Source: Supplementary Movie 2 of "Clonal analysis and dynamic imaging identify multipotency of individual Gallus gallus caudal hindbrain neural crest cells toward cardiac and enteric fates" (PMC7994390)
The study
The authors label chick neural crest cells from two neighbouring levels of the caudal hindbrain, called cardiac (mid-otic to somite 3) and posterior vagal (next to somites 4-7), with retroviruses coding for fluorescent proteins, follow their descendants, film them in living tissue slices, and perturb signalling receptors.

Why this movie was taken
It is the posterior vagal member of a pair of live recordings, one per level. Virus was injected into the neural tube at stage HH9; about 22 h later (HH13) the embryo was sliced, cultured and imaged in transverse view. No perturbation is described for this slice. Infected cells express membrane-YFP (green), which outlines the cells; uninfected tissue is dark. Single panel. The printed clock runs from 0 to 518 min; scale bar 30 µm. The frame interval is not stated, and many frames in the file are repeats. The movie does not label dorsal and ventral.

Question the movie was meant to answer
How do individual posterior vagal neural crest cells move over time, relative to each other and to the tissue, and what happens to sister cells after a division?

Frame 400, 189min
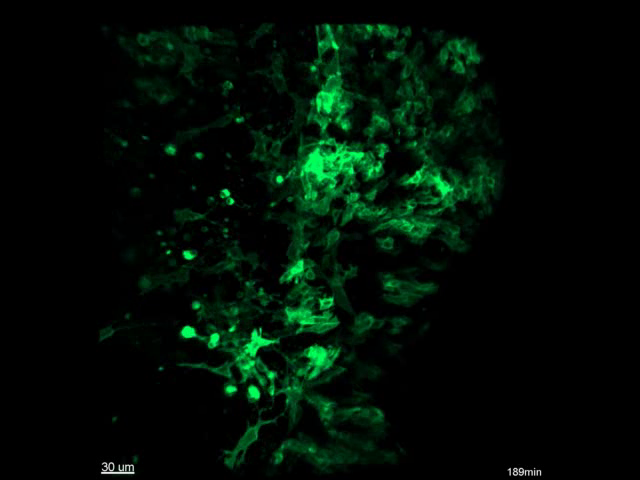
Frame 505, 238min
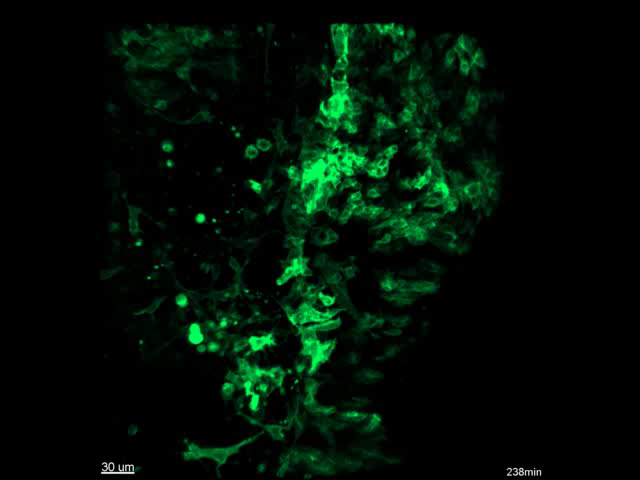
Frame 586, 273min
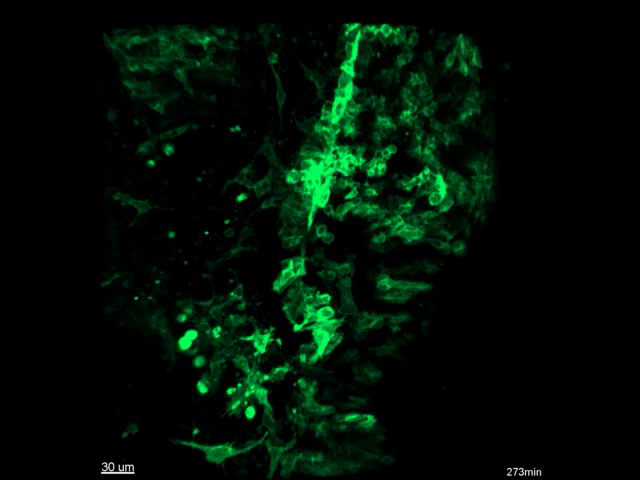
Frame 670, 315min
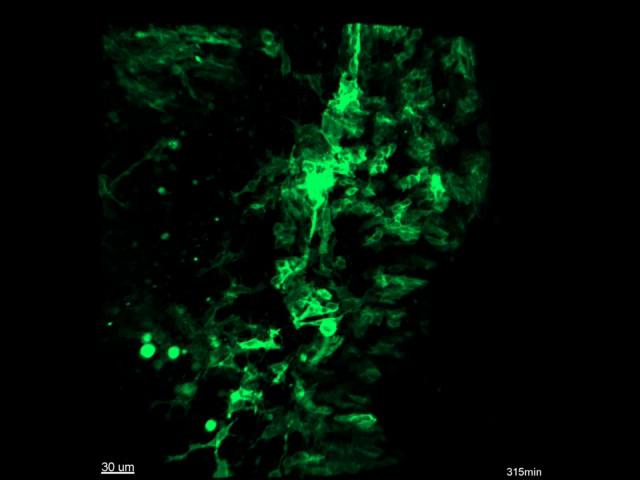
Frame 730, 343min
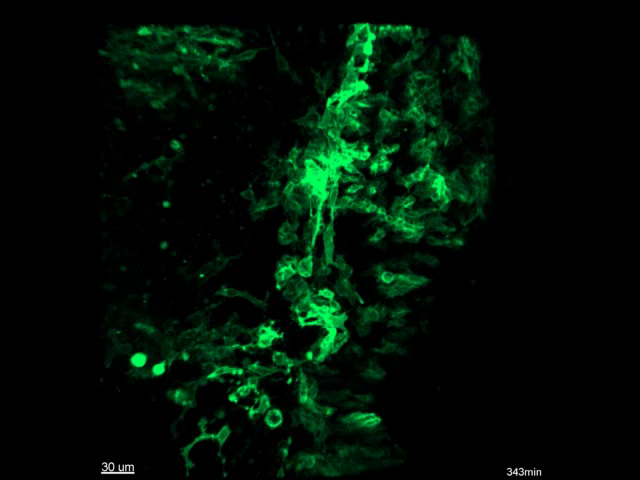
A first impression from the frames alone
A second lane of spindle-shaped cells appears inside the border. Seen: from about 189min, faint polygonal or spindle cells occupy this gap, aligned mostly along the border and perpendicular to the radial packed cells. They include a long spindle at 343min, a tapered cell at 357-371min, a branched cell at 431min, a rod at 445-448min and long strands at 490-518min. The notes treat only single members. Cells of mesenchymal shape inside a supposed neuroepithelium are unexpected. Inference: crest may be moving along the tube surface, cells may be leaving the wall after HH13, or the assumed tissue boundary may be wrong. This would be a route separate from the outward cluster.

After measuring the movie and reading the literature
A few thin cells fill the tube-side cleft
In one cultured chick slice, a dark cleft beside a tissue that is probably the neural tube is gradually occupied, from about three hours on, by a few thin cells lying along its surface; the one cell that could be followed went down and then back up, so a second migration stream is not shown.

What cannot be settled comes first. There is one posterior vagal recording, one projected channel and no laminin, SOX2 or crest stain. Brightfield snapshots do not mark the tube edge. Cell identity, depth and the tissue boundary are therefore inferred.

The cells themselves are there. A faint process reaches into the gap at about 175-182 min and is a spindle by 189 min; long strands lie along the wall edge by 490-518 min. The border-parallel share of lane signal is 0.08-0.32 before 189 min, then 0.41, reaching 0.80 at the end with a dip to 0.31 at 315-343 min. The neighbouring wall stays at 0.03-0.10 while brightening fourfold, so brightening alone does not explain it. No splice occurs at onset.

Three corrections are needed. First, the gap did not form at 189 min; it is present at 0 min and is then occupied from its border side, and one small cell already sat in it at about 70 min. Second, the first reader's spindle (343 min), tapered cell, branched cell and rod are one cell by my track, so I count at least three cells rather than a stream. Third, "inside" assumes that the border masses mark the tube edge. If the right-hand tissue is tube, its edge more simply lies where the radial cells end, with the lane outside.

A separate route is not shown. The single cell followed went about 13 px ventrally, then 40 px dorsally between 343 and 462 min, shifting about 24 µm towards the wall. That suits the individual, mixed motion in the paper.

The best explanation is crest spreading on the tube's outer surface (about 60%). Lane signal starts beside the border masses, 2 of 2 cells examined at first appearance were joined to the upper mass in projection, and Fig 3h shows a posterior vagal stream beside a tube. Against it, a branched cell lies within the wall area at 455-483 min and late strands overlap the wall's ends, so late exit from the wall stays open. The right-hand tissue could also be somite: the authors' x axis points right, and border masses become palisade-like.

The cardiac movie shows no such lane by eye; the lateral movies cannot test it. The source prints frames containing these cells without remark. My searches found no account of this late filling, but vagal coverage was thin. It is a modest new case of a known kind.

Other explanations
1. Cells leaving the wall directly into the cleft after HH13 (about 12%). For: the lane abuts the wall; branched cell in the wall area at 455-483 min. Against: lane signal starts on the border side; 0 wall cells were seen to turn and exit, but no systematic search was made.

2. Ordinary wall cells changing focus or becoming visible (about 8%). For: YFP brightens about fourfold, depth unknown, faint signal is lost in dark codec blocks. Against: the wall stays radial at all brightness levels, while the followed cell changes shape, branches and reverses. Focus could still set the apparent onset of the faintest cells.

3. The right-hand tissue is labelled somite/dermomyotome, not tube (about 18%). For: the authors' x axis points right from the dorsal-most tube; the tissue is thick; border masses become palisade-like; reviewers raised leakage. Against: radial, heavily labelled tissue is what lumen injection gives, as in Fig 3i; the left is largely unlabelled.

4. Shrinkage or a culture tear opened the space (about 2%). Against: gap present at 0 min and not widening at 189 min.

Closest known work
Nearest opened: PMC7994390 (the source itself): same recording, snapshots contain the cells, and Fig 3h shows crest beside the tube. Left as new: the late occupation from about 180 min, and one reversal.

PMC5662599 (passages read): avian crest in culture can switch front and back towards SDF-1, so reversal is known; no vagal slice cleft in the passages read.

PMC4730126 (review, passages read): crest exit and sclerotome formation around the tube; returned passages did not describe this lane.

PMC2886003, PMC3548841, PMC4893160: abstract openings only, not opened; trunk crest routes in snake, zebrafish, and chick/zebrafish.

Established knowledge, not tested here: ventromedial crest migration between tube and somite is textbook.

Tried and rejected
- Splice or jump at 189 min: rejected.
- Gap opening at 189 min: rejected; present at 0 min.
- Brightening as sole cause of the orientation change: rejected by the wall control.
- Cumulative drift estimate: a test shift of (3, -5) came back as (2.5, -4.05), so early absolute drift is not relied on; the keyframe version leaves residual wall motion before 200 min.
- Net flow along the lane from a y-t plot: cells overlap; no rate claimed.
- Placing the tube by apical divisions or brightfield: not decisive.

